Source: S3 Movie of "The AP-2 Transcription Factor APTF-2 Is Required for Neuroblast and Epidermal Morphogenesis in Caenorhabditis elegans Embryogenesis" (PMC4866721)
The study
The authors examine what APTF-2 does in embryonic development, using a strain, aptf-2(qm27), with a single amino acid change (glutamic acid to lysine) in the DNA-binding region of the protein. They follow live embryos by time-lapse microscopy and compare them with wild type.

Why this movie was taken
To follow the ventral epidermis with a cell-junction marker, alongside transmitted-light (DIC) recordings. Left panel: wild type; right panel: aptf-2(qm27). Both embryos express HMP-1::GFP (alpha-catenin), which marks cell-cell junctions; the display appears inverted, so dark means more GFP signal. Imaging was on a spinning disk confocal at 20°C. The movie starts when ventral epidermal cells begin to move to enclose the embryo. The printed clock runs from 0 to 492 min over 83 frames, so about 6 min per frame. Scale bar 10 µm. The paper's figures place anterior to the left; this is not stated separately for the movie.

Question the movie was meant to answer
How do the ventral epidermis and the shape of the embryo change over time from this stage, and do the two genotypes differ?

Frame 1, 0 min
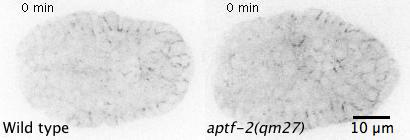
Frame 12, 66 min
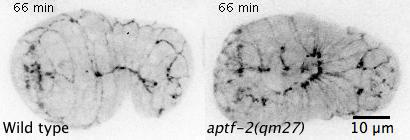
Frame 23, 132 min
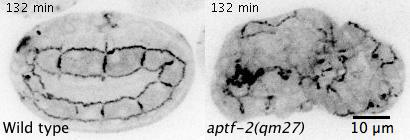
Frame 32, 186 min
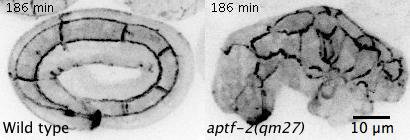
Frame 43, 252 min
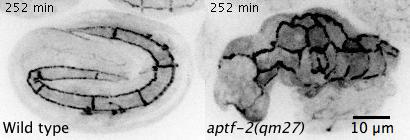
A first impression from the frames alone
An early HMP-1 cluster marks the place where one epidermal flank later curls into a hook. Seen: at 0-24 min the mutant has a patch of HMP-1 puncta among presumed ventral neuroblasts, off the midline, with no clear wild-type equivalent. By 42 min the leading edge of the nearer flank bends into a tight hook close to that site, while the opposite flank keeps a long, straight free edge. The wild-type flanks form a symmetric pocket. Inference: abnormal adhesion or delayed cleft closure among neuroblasts may snag or attract the epidermal edge, so the asymmetric closure failure would start in the substrate. The two could also be near each other by chance.

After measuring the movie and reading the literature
Early junction spot not shown to snag skin
In one mutant worm embryo a patch of junction protein does lie off-centre ahead of the closing skin, but the edge beside it was not slowed relative to the opposite edge before the two slowed together, a similar spot appears in one frame of the one normal embryo, and the clearest lopsidedness lies further forward.

What could not be tested comes first. The claim needs cluster position compared with hook side in many embryos, a neuroblast marker, focal depth, and wild type at the mutant's early stage. There is one mutant and one wild-type embryo, and none of three other movies shows ventral HMP-1.

During ventral enclosure, epidermal cells crawl over neuroblasts. The reader proposed that a patch of HMP-1 in that substrate marks, and may cause, a later hook in one flank.

The patch is real in this embryo. A peak at its moving site is found in all eight frames from 0 to 42 min, drifting toward the midline at 0.10 µm/min while the outline stays still. It is the strongest interior peak at 0-6 min but not the only one; a weaker one near the midline lasts five frames. Its absence from wild type is not established. By edge position the wild-type recording starts at about the mutant's 24 min, and one wild-type frame (6 min) shows a similar streak ahead of the edge.

The hook is also real, but its step from anterior cells to pocket rim is 12 px, against 13 px in wild type, so the shape itself need not be abnormal.

I compared the flanks beside the cluster under 54 tracking settings. From 18 to 42 min the cluster side moved slightly faster, 0.252 against 0.216 µm/min, in all 54. From 42 to 72 min both slowed, with no consistent difference (slower on the cluster side in 21 of 54). This speaks against snagging. The early excess, about 0.9 µm, leans toward mild attraction, but 54 settings on one embryo are still one observation. The larger difference is anterior: at 54 min the cluster-side edge is 6 px from the midline and the opposite edge 20 px; its speed could not be measured stably.

The likeliest identity is a contact point among converging neuroblasts. HMP-1 gathers at neuroblast rosette vertices in 9 of 9 wild-type embryos at cleft closure, and rosettes lie beneath the closing pocket. The source paper already argues that neuroblast defects precede failed enclosure. One of its tables cuts against a simple delayed-cleft account: closure is slow in qm27 (60 versus 20 min), yet the following interval is unchanged (108 versus 107 min). Fig 2B seems to show the same embryos without marking the cluster.

Seen: a moving cluster, a hook, anterior asymmetry. Untested: what the cluster is and whether it affects the edge. What remains new is a single unexplained coincidence.

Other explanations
1. Snag by the cluster: about 5%. For: the gap stops shrinking at 42 min. Against: the opposite edge slows over the same 42-72 min window by the same amount (slower on the cluster side in 21 of 54 settings); before that the cluster side is faster, in 54 of 54.
2. Attraction or bridging by the cluster: about 12%. For: the small early excess (0.038 µm/min), and edge and cluster lie close by 66 min. Against: the excess is about 3 px over 24 min in one embryo; the flanks part more widely anterior to the cluster; other interior peaks lie nearby.
3. Unrelated structure near the hook by chance (deeper junction, dying cell): about 25%. For: several interior peaks exist, so one near the hook is not surprising; focal depth is not stated in the passages read; apoptosis is reported for the null allele. Against: the streak is traceable for at least 42 min and moves inward.
4. Artefact: about 3%. Against: persistence, coherent motion, stable outline.

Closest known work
Nearest: PMC10016700 (opened), Serre et al. 2023. Same: HMP-1 accumulates at neuroblast rosette vertices on the ventral side; neuroblasts are the epidermal substrate. Different: cleft stage, about 1 h before enclosure; srgp-1, not aptf-2; no hook. Left as new: only an off-midline cluster traceable into enclosure in 1 qm27 embryo.
PMC13072950 (opened), review: leading cells meet first, then pocket cells close as a purse-string; two transient neuroblast rosettes with myosin foci lie below.
PMC4866721 (opened): the source.
PMC4306670 (Ikegami 2012): tried, unavailable. PMC3410845, PMC2274882: search results only.

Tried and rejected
Snag: no relative slowing on the cluster side. Attraction: small excess in its favour, not decisive. Drift: outline stable, but patch matching was too noisy to map tissue flow. Automatic tracking of wild-type leading cells failed after 6 min, so peak positions from a check are used.
Corrected from my first version: I wrote that both flanks advance equally (0.25 and 0.25) and that the cluster-free side then slows slightly more; over 54 settings the cluster side is slightly faster early and the late difference has no fixed sign. I gave 0.32 µm/min for the upper anterior edge; that depends on the tracker, median 0.14. I called the hooked flank healthier; only its more advanced anterior cells were seen. I leaned on delayed cleft closure; S3 Table speaks against that on average.

